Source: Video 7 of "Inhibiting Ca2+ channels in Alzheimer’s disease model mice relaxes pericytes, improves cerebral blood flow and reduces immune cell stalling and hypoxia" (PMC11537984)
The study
The authors use in vivo two-photon imaging and blood flow measurements in APP NL-G-F mice (an amyloid model, called AD mice) to ask what controls capillary diameter and flow, testing calcium channel block with nimodipine.

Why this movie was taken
It follows labelled leukocytes in capillaries of the barrel cortex of AD mice. No drug treatment is stated for it. The file has at least two clips, each apparently with its own clock in seconds. Red is Texas Red in the blood; unlabelled blood cells can appear as dark shadows in the dye. In the neutrophil clip, green is a low dose of fluorescent anti-Ly6G marking neutrophils, plus autofluorescence from a labelled amyloid plaque; AV is an ascending venule. In the monocyte clip, green is Iba1-eGFP, marking monocytes in the blood and also microglia and perivascular macrophages in the tissue. The paper describes single-plane imaging at 2 Hz for these recordings. Scale bars 20 µm.

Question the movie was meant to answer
How do labelled neutrophils and monocytes behave inside capillaries over time, and what does blood flow do in the same vessels?

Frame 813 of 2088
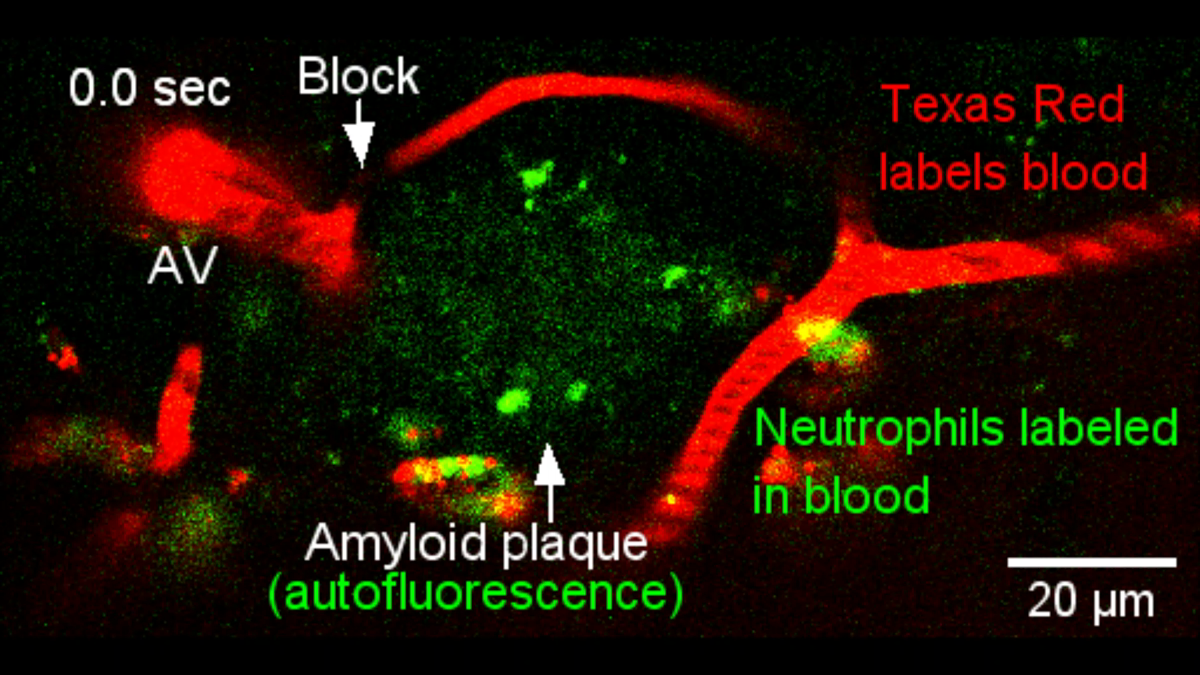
This is a capillary network in the barrel cortex of an AD mouse, where a branch arching past an amyloid plaque joins a tributary of an ascending venule. The authors' card introduces it as a stall lacking a neutrophil. In the vessels shown just before it, two Ly6G-labelled neutrophils shot along a flowing capillary, about 57 and 28 µm in half a second, while another branch stayed blocked by unlabelled material. Red cells normally deform and pass in file, whereas neutrophils are larger and stiffer and can lodge, so this vessel asks what else can stop a capillary. Texas Red fills the plasma and blood cells exclude it.

At time zero the branch appears stalled. Its plasma column is almost uniform, without red-cell shadows, and stops at a dark gap at the marked block, just before the venule. The parallel dark stripes in the capillary on the far side of the plaque, and streaks in the venular tributary, suggest that red cells are still moving there, so the failure looks local. The gap has no clear Ly6G signal, so the obstructing cell's identity is open; part of the gap could also be vessel leaving the focal plane. The bright body beside the capillary fork signals in both channels and is probably an autofluorescent or dye-laden perivascular cell.

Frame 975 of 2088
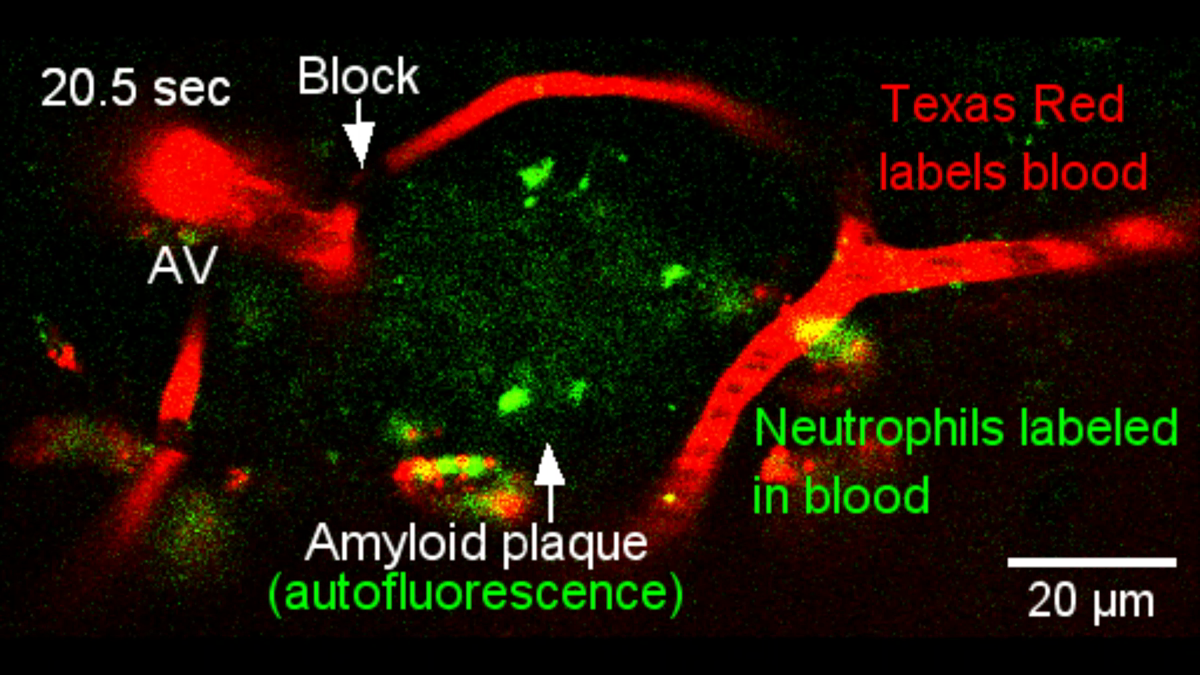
The arched branch stays stalled for the whole 20 s while its neighbours keep flowing, so this is a sustained local block and not a pause in the network. Its dye column remains uniform, with no red-cell shadows, and still ends at the same dark gap before the venular tributary. With no outflow, blood arriving at the far fork probably takes the open path, leaving mostly still plasma in the arch. In the other capillaries at that fork the shadows keep rearranging, and the streaks in the tributary change too, as expected of moving cells.

The short capillary below the venule flows in stops and starts. Dark, Ly6G-negative gaps, probably red cells, are usually replaced within half a second, but the same pattern holds still from about 11.5 to 13 s before moving again. Neither the steps nor the pause gives a direction.

The block itself still shows no clear Ly6G signal. A faint thread of plasma runs through the gap, so the lumen probably lies in plane with an unlabelled body about 7 µm long inside it. A weakly labelled neutrophil remains possible, as do another cell, a narrowed lumen, or both together.

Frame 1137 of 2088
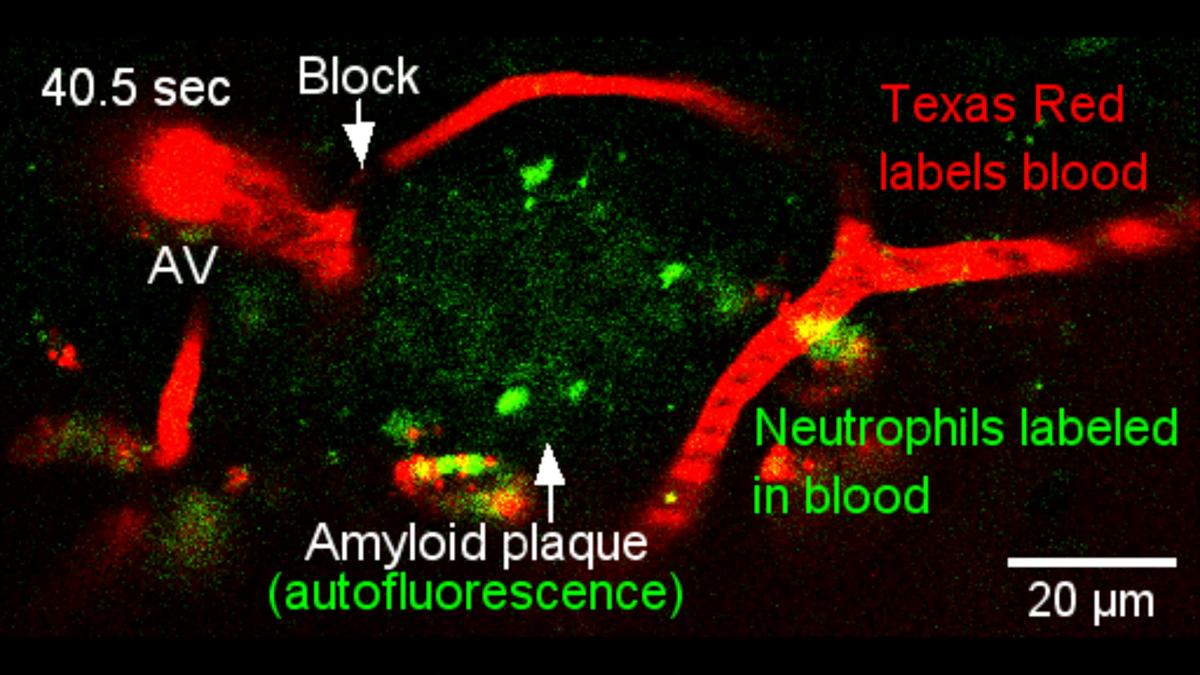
The block holds through 40.5 s, so the arched branch still carries no visible red-cell traffic. Its dye column stays uniform and ends at the same gap, so whatever plugs it has not crept downstream, and the gap still lacks clear Ly6G signal. Red-cell shadows keep rearranging at the far fork. The venular tributary alternates between streaked and almost cell-free plasma, suggesting that another feeder still supplies it with an uneven stream of cells.

In the capillary below the venule, a gap seen near the bend at one moment is usually gone half a second later, so successive cells are passing and no single cell can be followed. Flow there hesitates now and then, with the pattern nearly unchanged over half a second near 26 and 38.5 s, and its direction stays unresolved.

A strong Ly6G signal appears at the far end of the tributary at 37.0 s only, just as the plasma beside it clears of red cells. This is probably a neutrophil passing in from the other feeder, like those that crossed the earlier network. It also shows that the antibody can mark a neutrophil in this vessel bed, which makes a fully labelled neutrophil in the silent gap less likely.

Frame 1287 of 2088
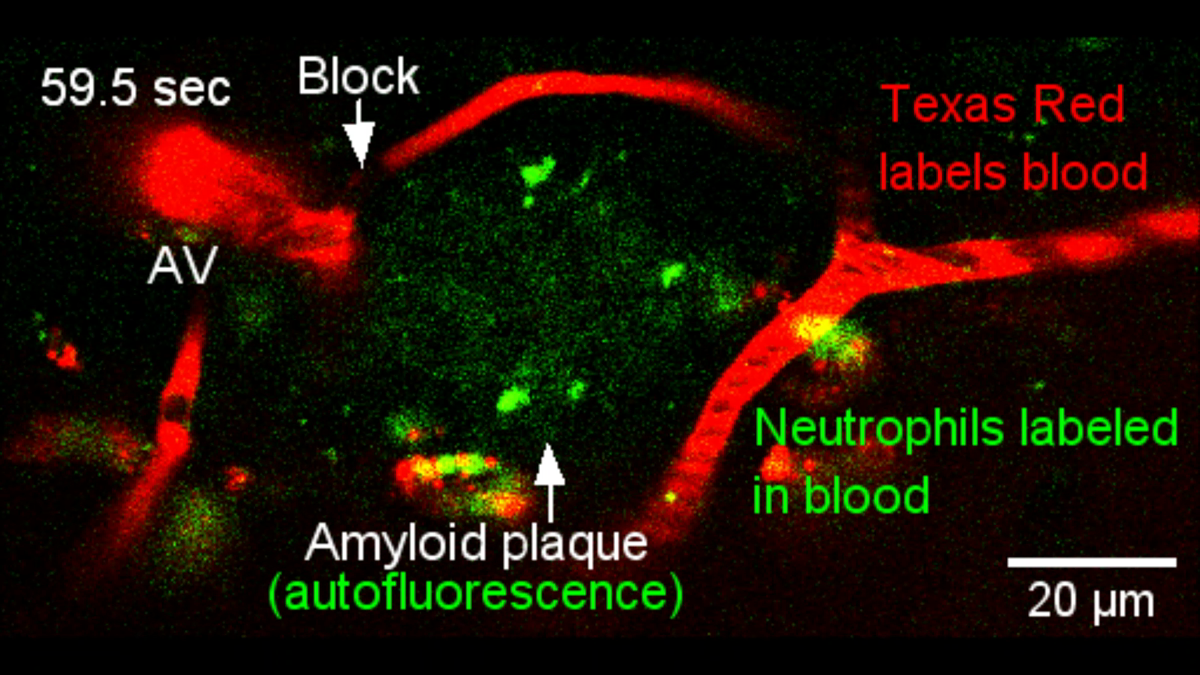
The block has now lasted almost a minute, and the arched branch is still stalled at 59.5 s: its plasma column stays free of red-cell shadows and ends at the same gap. Pressure from the flowing network has not dislodged the obstruction, which suggests a firmly wedged or adherent cell, a narrowed lumen, or both. The arch's dye column is only about 2.2 to 2.8 µm wide, against roughly 4 to 5 µm in the flowing capillaries around it, so even a small cell would be tightly squeezed here. The gap still has no clear Ly6G signal.

Flow continues at the far fork. In the side capillary leading away from the plaque, plasma slugs and dark cell-filled gaps are rearranged at every sample. Shadows also come and go in the short stub pointing toward the arch. If the stub is the arch's inlet, red cells probably reach its mouth without travelling through; it may instead feed another vessel out of plane.

Below the venule, gaps still change almost every half second, apart from a hesitation near 47 to 48 s. Intermittent passage of different cells fits this, and direction is unresolved.

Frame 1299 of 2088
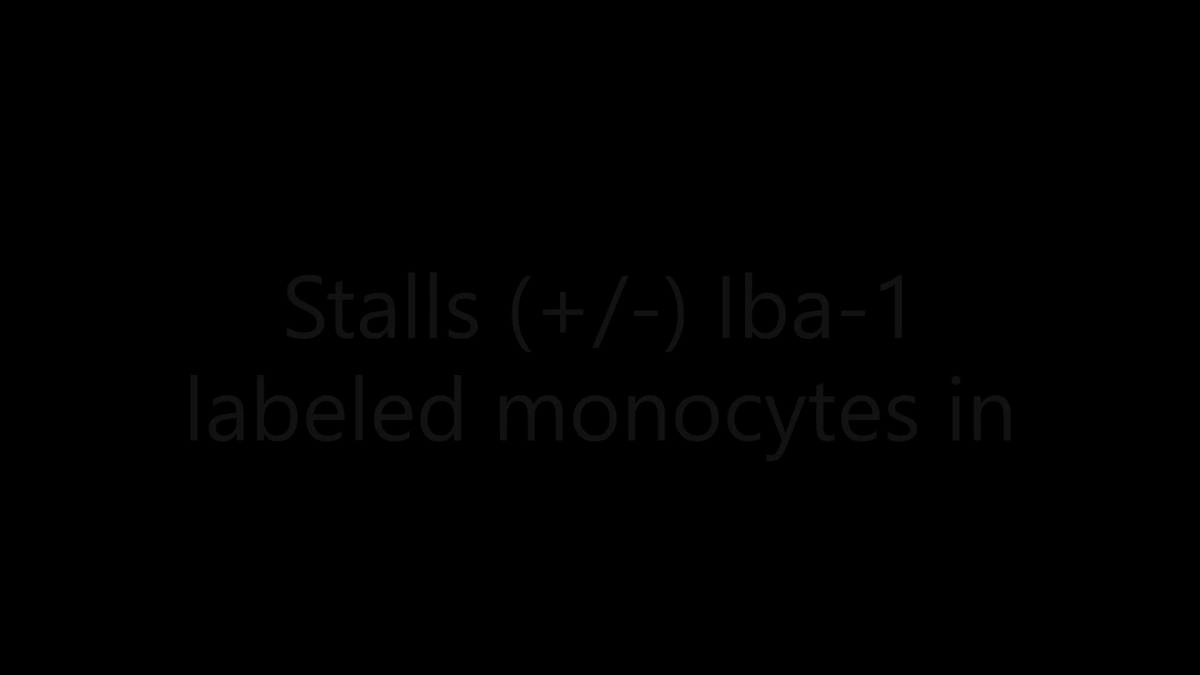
The neutrophil recording ends with the arched branch still blocked at 59.5 s, its last visible time point. We never see the block clear, so about a minute is only a minimum for how long it lasted. No tissue is visible now: a title card introduces stalls with and without Iba1-labelled monocytes. It implies that a capillary can stall without a labelled monocyte in it, much as the arch stalled with no clear Ly6G signal at its gap.

The next clip asks whether monocytes, another large leukocyte type, also lodge in capillaries and stop red cells. Iba1-eGFP is made by the cells themselves, so labelling does not depend on an antibody reaching a plugged vessel. Microglia and perivascular macrophages carry it too, so a monocyte must be shown inside the dye-filled lumen. Red-cell shadows that freeze when it lodges and move when it leaves would support it as the plug.

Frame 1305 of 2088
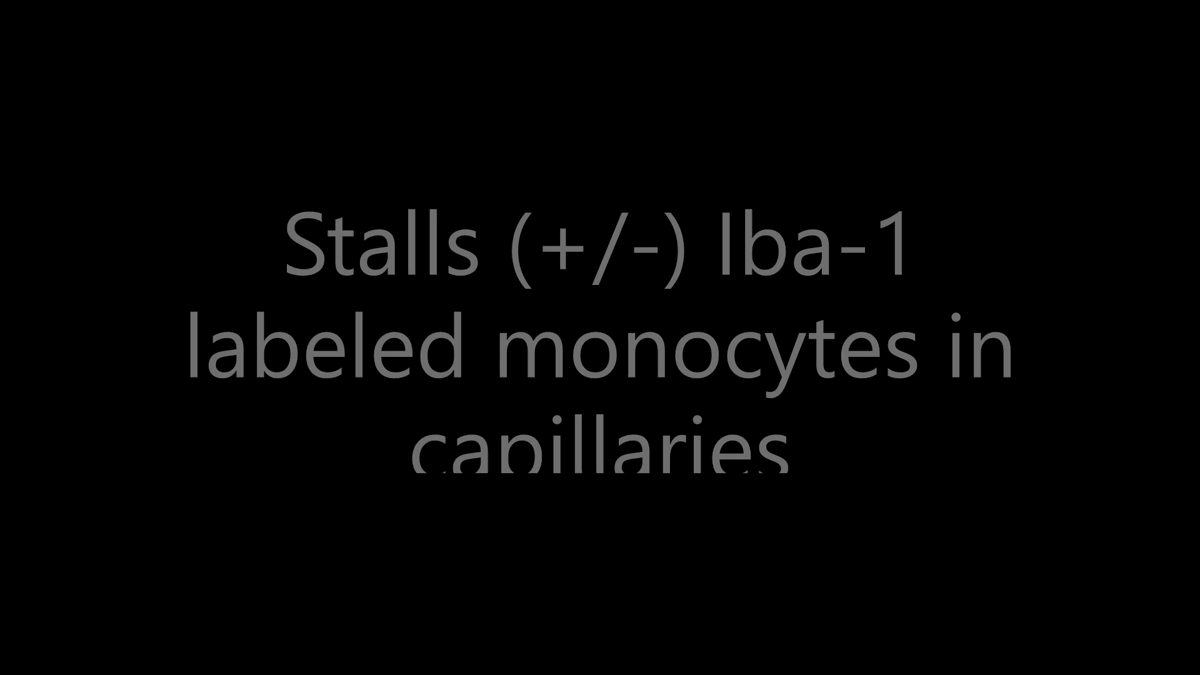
No tissue is visible in this interval, so nothing new can be said about flow or about the blocked arch. The title card, still coming up, only places the coming stalls, with and without Iba1-labelled monocytes, in capillaries.

That pairing matters because the two kinds of stall would mean different things. A stall holding an Iba1-eGFP cell inside the lumen would make a monocyte a candidate plug, though a cell can also come to rest in a vessel that has already stopped flowing. A stall without one would point to another cause, such as a neutrophil, which normally lacks Iba1, wedged red cells, a platelet clump or a narrowed lumen, and eGFP alone could not tell these apart. The order of events will therefore be the main evidence: whether the monocyte arrives before the red cells stop, and whether they move again once it leaves.

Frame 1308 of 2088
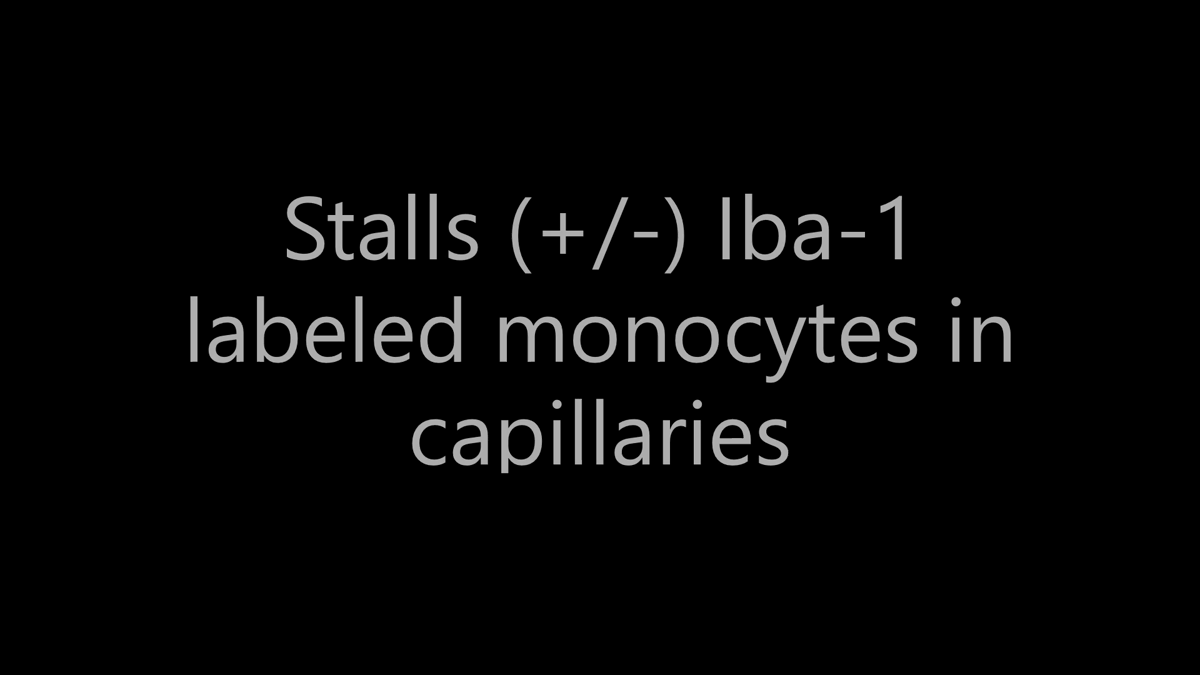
No vessels or cells are visible in this interval, only the title card still appearing, so it adds no evidence about monocytes, red-cell flow or the blocked arch.

The wording "stalls (+/-)" labelled monocytes says only that stalls occur with and without these cells; it does not say that the monocytes cause them. The informative comparison will be within one capillary: if red cells stop with an Iba1-eGFP cell in the lumen and also stop there without one, the segment itself is probably prone to stalling, for example because it is narrow or its pressure drop is low. If they stop only while the cell is lodged, the monocyte becomes the likelier plug.

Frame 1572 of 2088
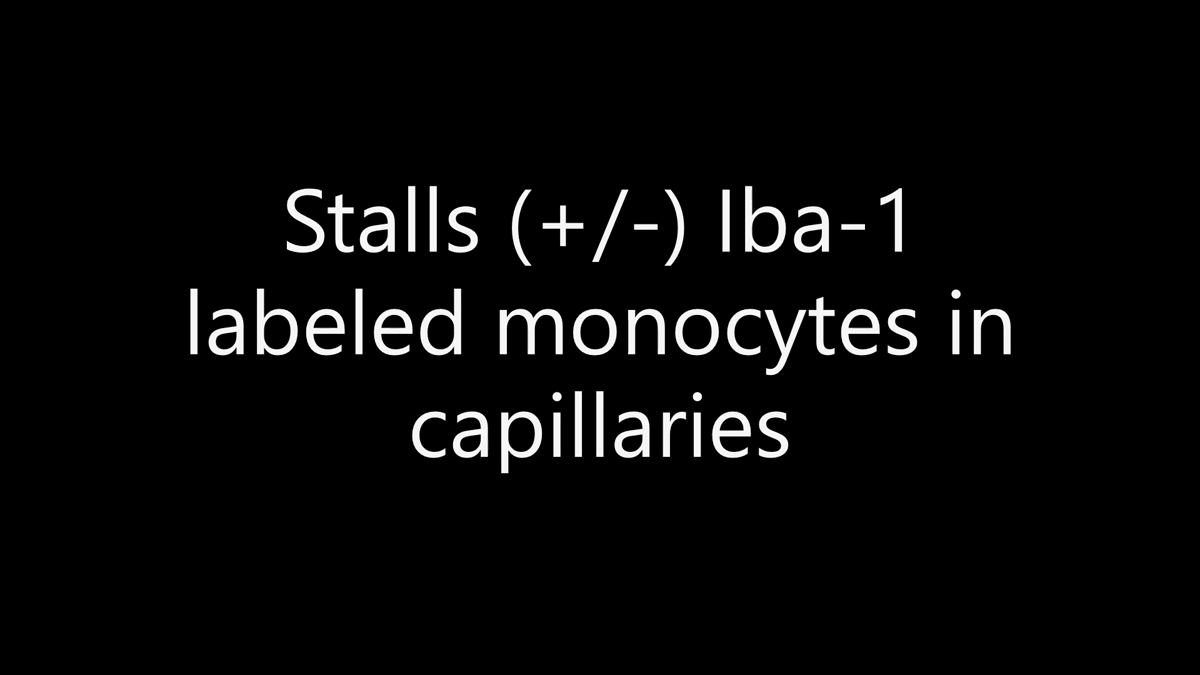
No capillary, monocyte or red cell is visible in this interval, because the title card simply stays up. It therefore tells us nothing about how long stalls last, and the blocked arch in the neutrophil clip still has no observed end.

One point will matter when tissue returns. In other studies, red cells usually cross cortical capillaries at several hundred micrometres per second or more, so a monocyte carried freely at that speed would pass through most of a field this size between images taken at 2 Hz. An Iba1-eGFP cell that stays in the lumen over successive images must therefore have been slowed, by squeezing through a tight segment, by adhesion to endothelium, or because flow around it had already dropped. Monocytes that pass freely will be easy to miss, so the clip will favour cells that linger.

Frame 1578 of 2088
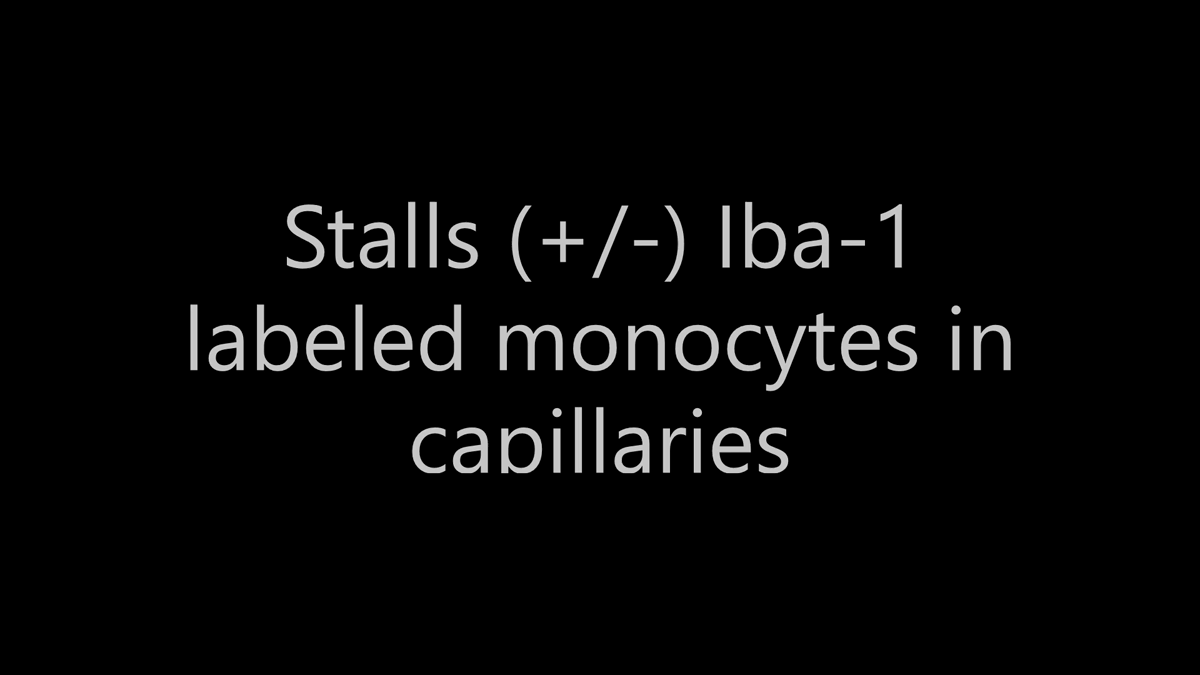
No capillary or blood cell is visible yet: the title card is only starting to fade out, so nothing new is known about monocytes, flow or the blocked arch.

My last note treated a lingering monocyte as a cell that had been passively slowed, but it may also be moving itself. In vessels of other tissues, patrolling monocytes crawl along the endothelium at roughly 10 µm per minute, sometimes against the flow. Over seconds such a cell would look almost fixed, yet over a minute it would shift by about its own length. Steady creep while red cells still squeeze past would favour crawling, whereas an Iba1-eGFP cell that fills the lumen, stays put and then leaves abruptly as red cells move again would favour a plug pushed free by pressure.

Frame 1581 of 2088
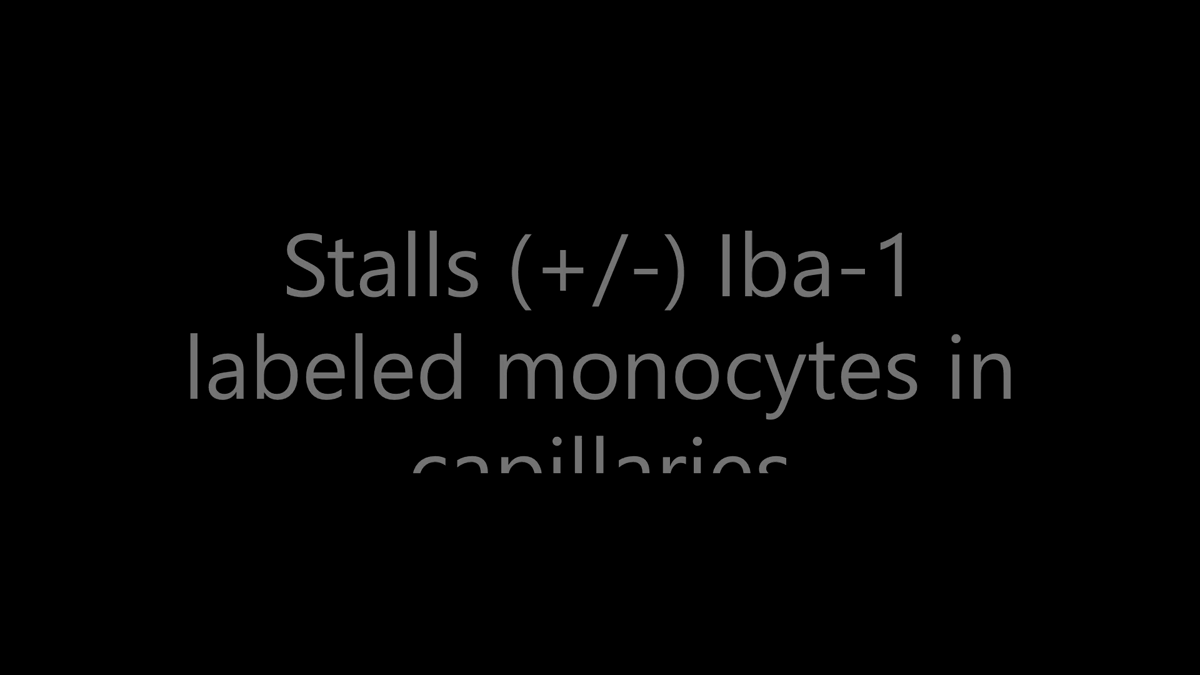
No capillary or blood cell is visible in this interval, because the title card is still fading out. Nothing is added about monocytes or red-cell flow, and the arch's block still has no observed end.

Where a monocyte stops could say as much as how long it stays. In other work, pericytes on cortical capillaries raise their calcium and contract, narrowing the lumen near their cell bodies, and amyloid beta promotes this constriction. A small loss of diameter matters more to a monocyte than to a red cell, because a monocyte is larger and deforms more slowly. If an Iba1-eGFP cell lodges where the dye column is already narrow, constriction probably set the trap. If it holds in a segment of ordinary width, adhesion to endothelium becomes likelier. Pericytes are not labelled here, so their part could only be inferred.

